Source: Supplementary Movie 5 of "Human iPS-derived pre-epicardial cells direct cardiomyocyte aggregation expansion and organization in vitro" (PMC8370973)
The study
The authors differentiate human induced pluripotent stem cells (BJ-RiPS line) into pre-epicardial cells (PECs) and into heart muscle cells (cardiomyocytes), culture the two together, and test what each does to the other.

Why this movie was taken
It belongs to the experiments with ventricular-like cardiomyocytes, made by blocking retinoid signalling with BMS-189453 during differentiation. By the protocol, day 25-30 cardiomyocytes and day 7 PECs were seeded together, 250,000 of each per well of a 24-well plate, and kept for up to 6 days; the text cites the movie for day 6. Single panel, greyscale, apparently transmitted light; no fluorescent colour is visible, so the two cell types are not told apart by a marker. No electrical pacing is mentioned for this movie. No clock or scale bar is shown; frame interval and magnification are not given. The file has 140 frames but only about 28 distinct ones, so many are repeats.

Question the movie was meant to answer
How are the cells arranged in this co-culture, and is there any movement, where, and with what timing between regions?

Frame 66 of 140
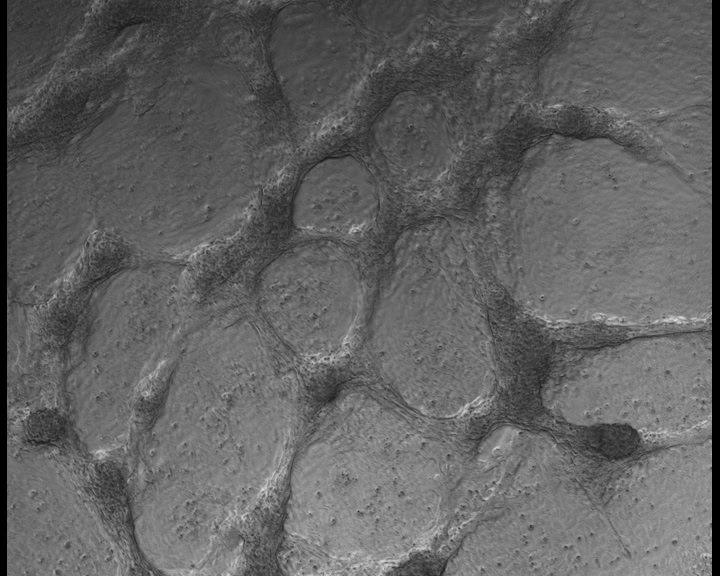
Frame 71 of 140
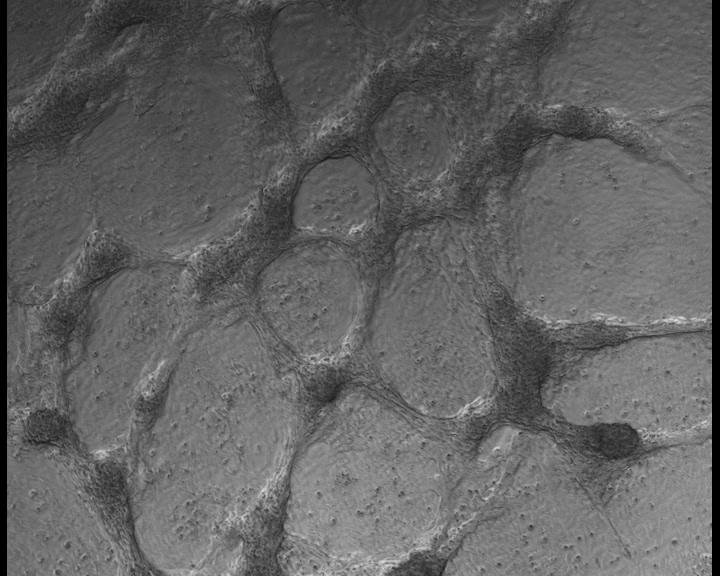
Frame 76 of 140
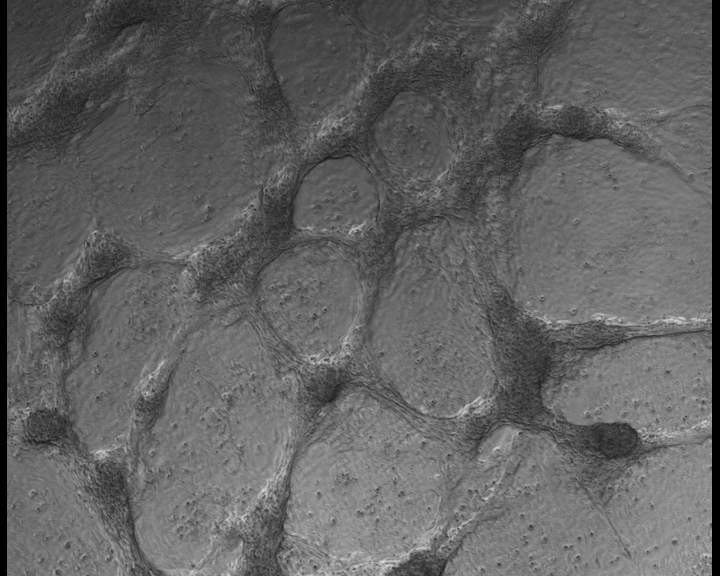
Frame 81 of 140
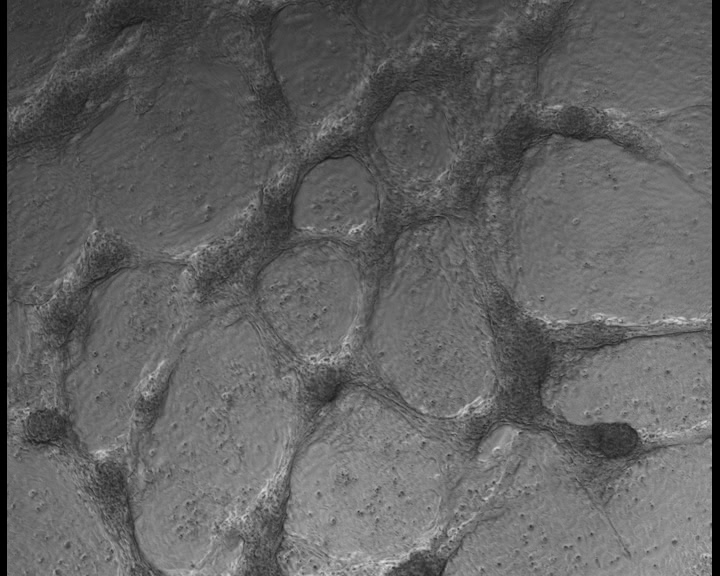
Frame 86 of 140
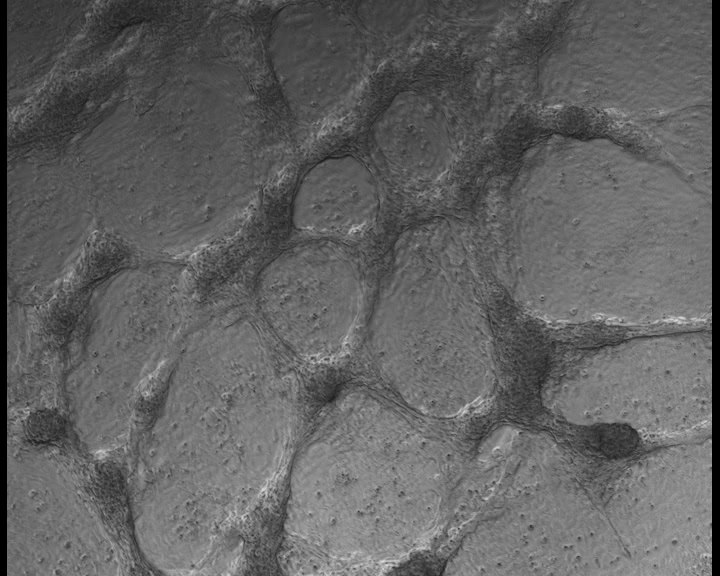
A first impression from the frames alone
Contraction is near-synchronous but ordered, and the regions that shorten first also relax first. Frames: every cord and node starts moving in the gap between frames 66 and 71. By frame 71 the small-node cord and the spindle-shaped cord have covered about four-fifths of their excursion, the broad node about three-fifths, the knob nearly half, and the arched and outer cords about a quarter to two-fifths. At frame 81 the early group is already relaxing while the late group is at its peak, and the same order holds at frames 86 and 91. Knowledge: gap-junction conduction through connected cardiomyocytes gives a short activation delay along the path. Inference: excitation probably enters from the small-node and spindle side and crosses to the arched-cord side. Because onset, peak and release all shift together, a passive tug on late cords is a weaker explanation. Differences in load or a line-by-line camera readout could still contribute.

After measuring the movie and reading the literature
One heartbeat reaches the lower left first
In the single beat recorded, heart-muscle cords at the lower left of the network shorten, peak and relax a fraction of a frame before cords at the top, so the beat is ordered rather than perfectly simultaneous, though whether this order repeats is unknown.

What cannot be tested comes first. The movie holds one beat, with no dye, no clock, no scale and no second dish orientation. Whether the order repeats, and what carries it, are open.

The movie shows a mesh of heart-muscle cords. It has 28 distinct images, and motion rises above a steady floor only between frames 66 and 91. The first reader's observation holds. At frame 66 all is at rest; by 71 the small-node and spindle cords have covered about four-fifths of their travel, the broad node and knob about half, and the arched and outer cords a quarter to a third. In an independent tracking of 102 tiles, 23 of the 26 earliest peak at frame 76 and 20 of 26 are below 0.9 of peak at frame 81, whereas 22 of the 26 latest peak at 81. Tiles that rise late fall late (rho 0.77), and duration does not depend on rise time (rho 0.08). Local shortening, which ignores rigid dragging, shows the same order. The agreement is not perfect: by block matching the top-centre cord is early and the left node is still at its peak at 81.

Camera readout is the serious rival, because the spread is under one frame and steepest from bottom to top. In the lower half, the left tile leads the right in 90 of 111 same-row pairs for rise and 81 of 111 for fall (p=0.001, 0.004), which row readout cannot produce. In the upper half there is no such order (73 of 123 and 63 of 123), so readout could account for much of the vertical part. Movie 4 failed as a control.

The interpretation needs narrowing. The early zone is the whole lower left, and the source may lie outside the field. Timing follows straight-line distance better than length along visible cords (R2 0.57 against 0.26, rough mask), so a route from spindle cord to arched cord is not shown. Paced Movies 2 and 3 show no field-wide gradient. Spread through coupled muscle is the likeliest cause by inference, about 65%.

The paper uses Movie 5 only for network formation, and Fig. 6 gives no timing. Elsewhere it reports synchronised network coupling (Fig. 4d) and a 0.08 s calcium delay in a 3D aggregate (Supplementary Fig. 5d). Motion-mapped contraction and relaxation waves in hiPSC-derived sheets are published, with the warning that contraction order need not follow electrical order. This is a real but expected instance of known physiology.

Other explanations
(a) Line-by-line camera readout as main cause, about 15%. For: the larger gradient is vertical; row identity explains 42% of timing variance; the whole 5-95% spread is under one frame; in the upper half there is no left-right order (73 of 123 same-row tile pairs, p=0.14 for rise; 63 of 123, p=0.43 for fall). Against: in the lower half the left tile is earlier in 90 of 111 same-row pairs for rise and 81 of 111 for fall (p=0.001 and 0.004, within-row shift/mirror null), and residuals after removing each row's median agree between rise and fall (rho 0.60; 0.47 by flow). Readout cannot produce that, but could still produce much of the bottom-to-top part; no valid control exists.
(b) Passive tug or load delaying some cords, about 12%. Against: local shortening has the same timing, late cords start in the same gap without opposite motion, release is shifted too. Mechanics and conduction are tied in a connected net, so not excluded.
(c) Regional contraction kinetics with simultaneous excitation, about 8%. For: PMC7511828 found that contraction order need not match electrical order. Against: duration does not vary with rise time, and the gradient is regional.
(d) Tracking noise, drift or repeated frames: rejected.

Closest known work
Nearest opened: PMC7511828 (passages): motion vectors with field potentials in hiPSC-CM sheets; contraction and relaxation waves spread from the paced site, while in spontaneous beats contraction starts at several sites and relaxation at the centre. Same kind of measurement; differs in being a monolayer, with electrical recording. What is left as new is only the instance: a PEC/ventricular-like cardiomyocyte net in which one beat rises and falls in the same regional order.
PMC8370973 (source, opened): synchronised network in 2D and delayed calcium wave in 3D; no contraction-order map.
PMC12365841 (opened, passages): voltage activation maps and conduction velocity in epicardial/cardiomyocyte engineered tissue; not motion.
PMC5940117 (opened, opening passages): net-shaped hiPSC-CMs, motion amplitude and velocity, raised gap-junction genes; no epicardial cells, no regional order in the passages read.
PMC10487143 (abstract only): review of optical mapping in iPSC-CM monolayers.

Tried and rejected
Geodesic distance along a cord mask: worse than straight-line distance; mask leaky and partly disconnected. Movie 4 as a readout control: its intermediate frame is shown once between two held frames at uniform fraction 0.44; pixel blend weight 0.50 but residual 7.1 of 15.3, not decisive, so not used. Phase correlation failed on an argument error; replaced by block matching. Movie 1: first component explains only 52% at sparse sampling. Movies 2 and 3: no field gradient. Amplitude as confound: none, rho 0.03. Left-right trend by flow: present in three bands below y=300 (rho 0.61, 0.82, 0.78), not above (-0.20, 0.20, 0.26); for fall it is not significant in the bottom band (0.23) and is reversed in the top band (-0.33, p=0.016).

